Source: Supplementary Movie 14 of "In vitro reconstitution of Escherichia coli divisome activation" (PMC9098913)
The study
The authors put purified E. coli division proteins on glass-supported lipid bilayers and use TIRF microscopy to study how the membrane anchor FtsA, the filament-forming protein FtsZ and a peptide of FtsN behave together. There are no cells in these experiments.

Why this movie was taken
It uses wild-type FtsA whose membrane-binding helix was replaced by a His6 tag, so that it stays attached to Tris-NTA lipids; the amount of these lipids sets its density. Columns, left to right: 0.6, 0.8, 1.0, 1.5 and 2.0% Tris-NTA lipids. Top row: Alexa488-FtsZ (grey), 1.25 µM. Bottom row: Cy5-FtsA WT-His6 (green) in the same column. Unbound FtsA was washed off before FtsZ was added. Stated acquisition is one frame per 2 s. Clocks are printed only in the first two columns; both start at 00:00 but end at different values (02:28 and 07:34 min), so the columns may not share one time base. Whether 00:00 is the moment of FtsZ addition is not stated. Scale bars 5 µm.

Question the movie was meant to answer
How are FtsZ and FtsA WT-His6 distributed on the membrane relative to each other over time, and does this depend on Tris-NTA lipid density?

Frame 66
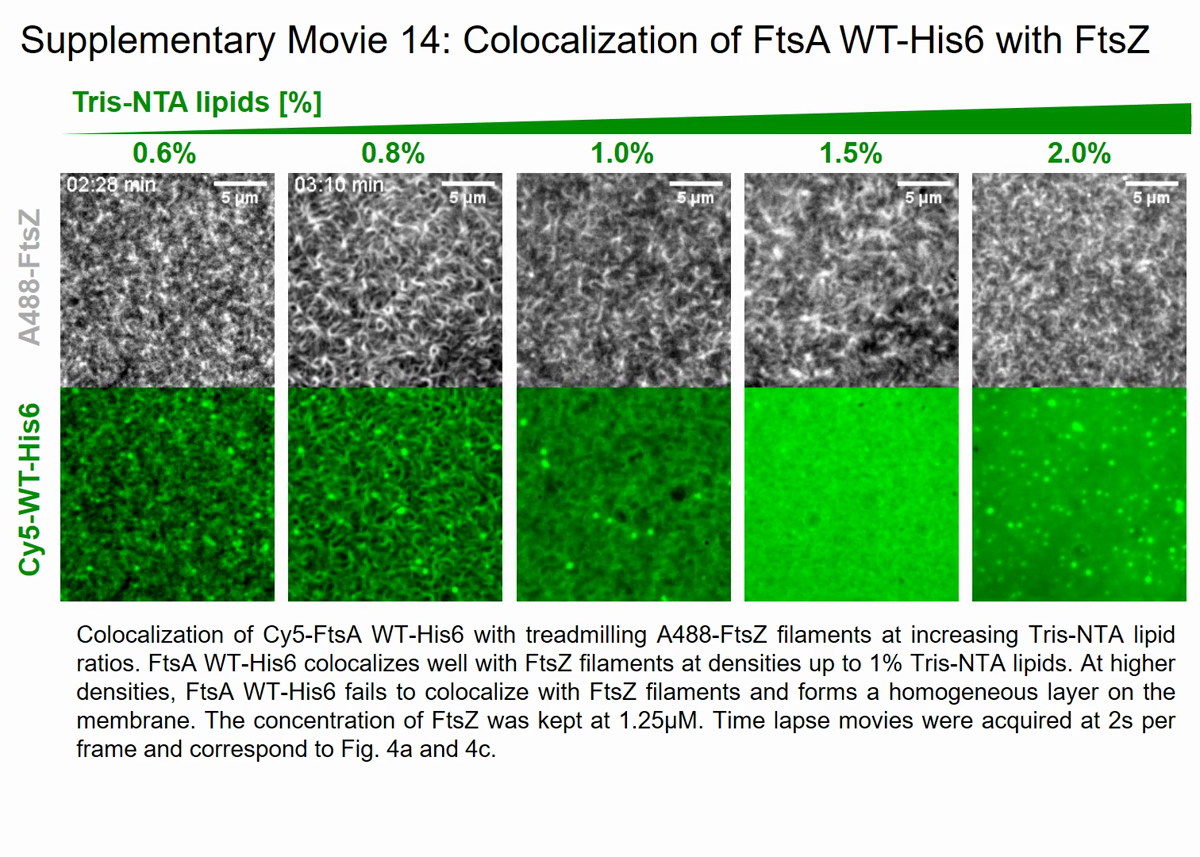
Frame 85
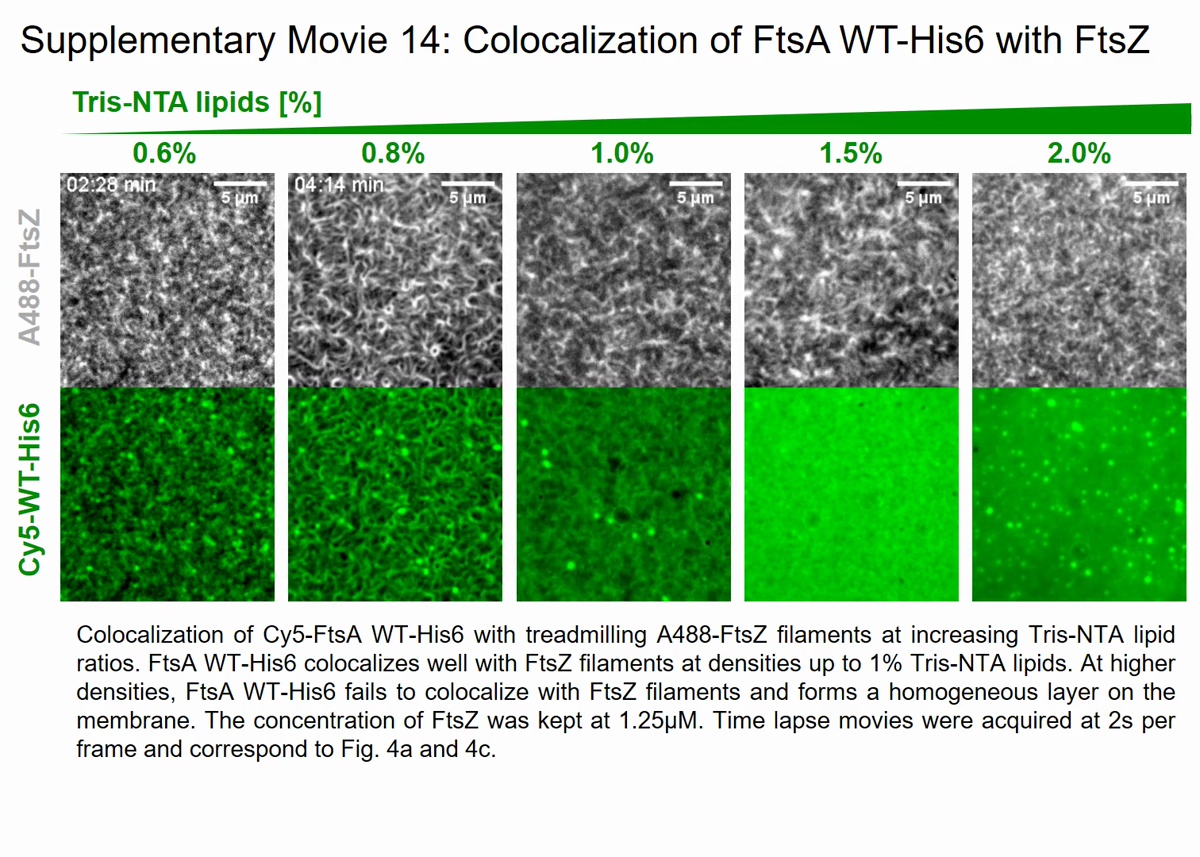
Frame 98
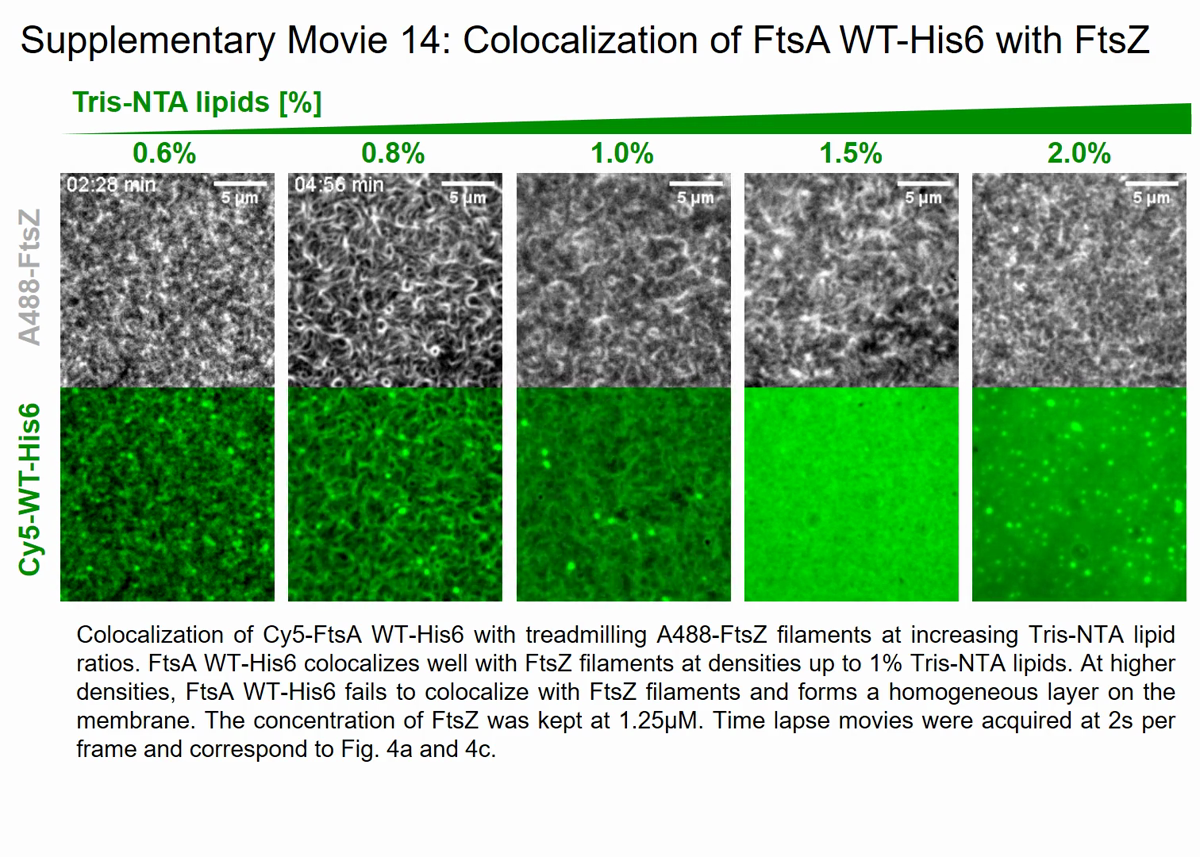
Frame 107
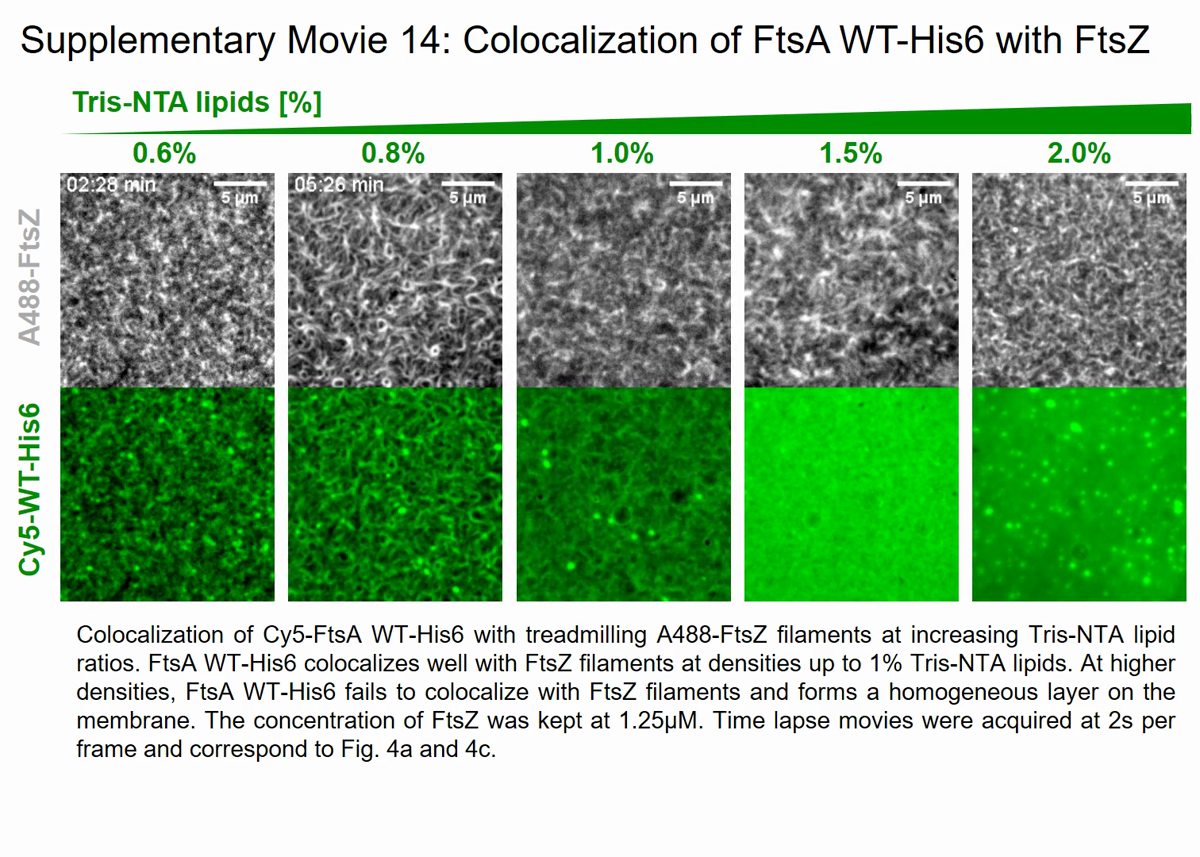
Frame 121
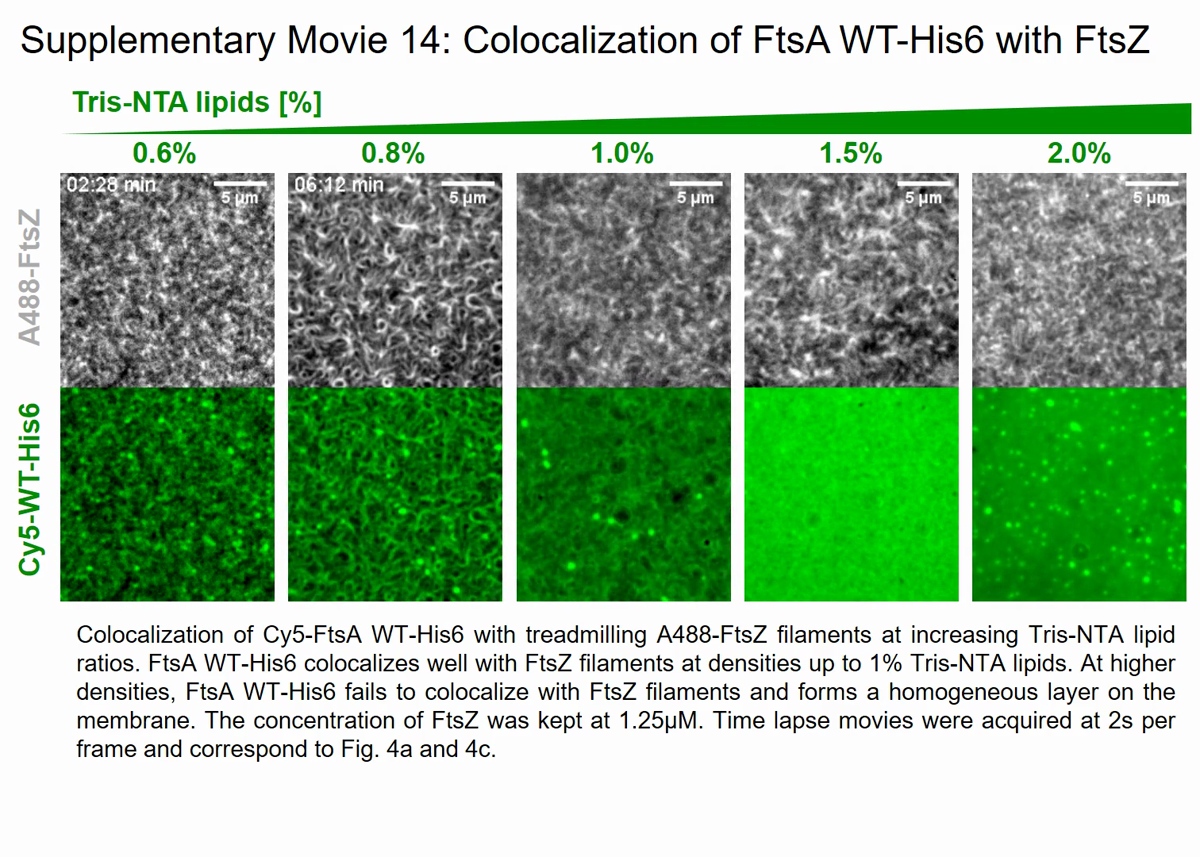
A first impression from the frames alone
One FtsZ hook closes into a long-lived ring with FtsA around the same dark centre. Frames: a strand curled into a hook by 03:10 closes into a ring about half a micrometre across by about 03:45 and is still there at 07:34, while neighbours are partly redrawn. FtsA is enriched along it. Established: membrane-bound FtsZ can form rings and swirls, and without ZapA rings were transient in a similar system. Inference: closure may remove the exposed ends that permit loss, so a sub-micrometre closed filament is kinetically trapped. Alternatively FtsZ wraps a fixed membrane defect. That the ring develops from an open hook in view makes its birth as well as its survival testable.

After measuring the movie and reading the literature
A long-lived FtsZ ring that keeps circulating
One curved strand of the bacterial division protein FtsZ curls into a ring that stays in place for more than four minutes, but brightness keeps travelling round it, so it looks like the treadmilling vortices already known for this protein rather than a frozen closed loop.

Two tests that the claim needs cannot be run: no single FtsZ molecules were imaged and no lipid dye was used. Treadmilling as the cause, and the absence of a membrane hole, are therefore inferred.

The event itself is there, once. In the 0.8% Tris-NTA column an FtsZ arc becomes a hook with two tails by frames 44-57, a loop at about 57-66, and an isolated ring by about 75 that stays until the end. FtsA becomes enriched on the same circle. Closure is slightly earlier than the first reader stated, and its exact time depends on the threshold. This is the longest-lived of 391 ring-like tracks in the column, a selected extreme; its birth was not matched to births in other movies.

The proposed explanation, that closing removes exposed ends and traps the filament, is not supported. Brightness circulates round the ring: directional asymmetry is 0.42, and 0 of 394 random positions in the field reach this; the sign holds in 81 of 81 analysis settings. The approximate rate is 33-37 nm/s, though a second angular mode disagrees. This favours a steady vortex whose filaments turn over. The group claim is narrower: 19-21 of 46 long tracks in this column exceed +0.2, 3 are below -0.2, and about half show no clear sense, against 14% and 16% of random positions. The only 2 long tracks at 1.0% have the opposite sign.

Some evidence favours the rivals. Closed rings outlast open hooks in the pooled data, and modestly so after matching ring score, but the order reverses in the 1.0% column. A dark FtsA spot lies at the later centre before closure (5th-13th percentile, frames 12-48), as a hole would predict; it was not dark at frames 7-12 (31st) and is less dark later, so a hole is less likely but not excluded.

The source paper shows such rings in Figs 1 and 4, and its movie description mentions only colocalization with treadmilling filaments. The nearest paper opened, PMC10709145, reports rotating FtsZ rings lasting 5-6 min with FtsA at the same FtsZ concentration; PMC5979038 describes strands closing into rotating rings at 34 nm/s. What is left is one example with an FtsA WT-His6 anchor. FtsA circulation was seen with R286W-His6 in Movie 15 (13 of 24 tracks) but not clearly here (11 above, 8 below, of 46). Because FtsZ also circulates less here, that difference is only a lead.

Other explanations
(1) Closed filament trapped because ends are lost. Needs no persistent circulation and longer life for closed rings. The first came out against it. The second is weakly for: pooled residual life 2.34 (424 closed windows, 253 tracks) against 1.17 windows (1883 hook windows); matched for template score 1.47/0.91, 2.55/2.28, 3.55/2.76; without the focal ring 1.44/0.91, 2.42/2.26, 2.84/2.76; longer in 0.8% (6.21/2.11), Movie 15 1.0% (3.21/1.00) and both Movie 1 columns, near equal in Movie 15 0.8% (2.92/2.57), reversed in the 1.0% column (0.43/0.63). Windows within tracks are not independent. So a closure advantage is possible, but end-loss as its cause is untested. About 0.08. (2) Wrapping a fixed membrane hole or particle. FtsA at the later centre is at the 31st percentile at frames 7-12, 5th-13th at 12-48, 24th-37th afterwards. The dark spot does precede closure, which favours this rival; that it was not dark at first and does not stay so dark speaks against, but blur from the ring could hide a hole. A nearby void stays at the 1st-3rd FtsA percentile from frame 48 without this ring surrounding it. About 0.1; not excluded. (3) Display or drift artefact: below 0.03.

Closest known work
Nearest: PMC10709145 (opened, passages): FtsZ with FtsA on bilayers at 1.25-1.5 µM forms chiral rotating rings lasting about 5-6 min, lifetimes measured, made of many transiently interacting filaments. Same: FtsZ concentration, persistence, rotation. Differs: no FtsA WT-His6 on Tris-NTA lipid in the passages read. PMC5979038 (opened, passages): FtsZ-YFP-mts strands grow into closed circles, which can reopen, then become steady rotating rings, 34 nm/s. Same: birth and circulation. Differs: no FtsA. PMC6016244 (opened, passages): His6 ZipA on NTA lipid gives rotating FtsZ swirls; different anchor. PMC6917738 (opened, passages): without ZapA ring-like structures form transiently. PMC7320174: title and opening only. Left as new: one hook-to-ring record with an FtsA WT-His6 anchor, a new instance rather than a new phenomenon.

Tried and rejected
Ring tracker in a check jumped to an adjacent void; discarded and redone. Displayed handedness is not claimed: Movie 3 columns at 0.2 µM (9 of 10 below -0.2) and 0.8 µM (2 of 2) are opposite to most other columns, and 0.4 µM is mixed (5 above, 2 below); Movie 15 at 0.8% is mixed (4 above, 2 below); image flips are unrecorded. Channel registration failed in Movie 14 1.0% (0.03) and Movie 15 0.8% (0.08), so FtsA circulation there is not interpreted. One run failed on memory and was replaced by checks.

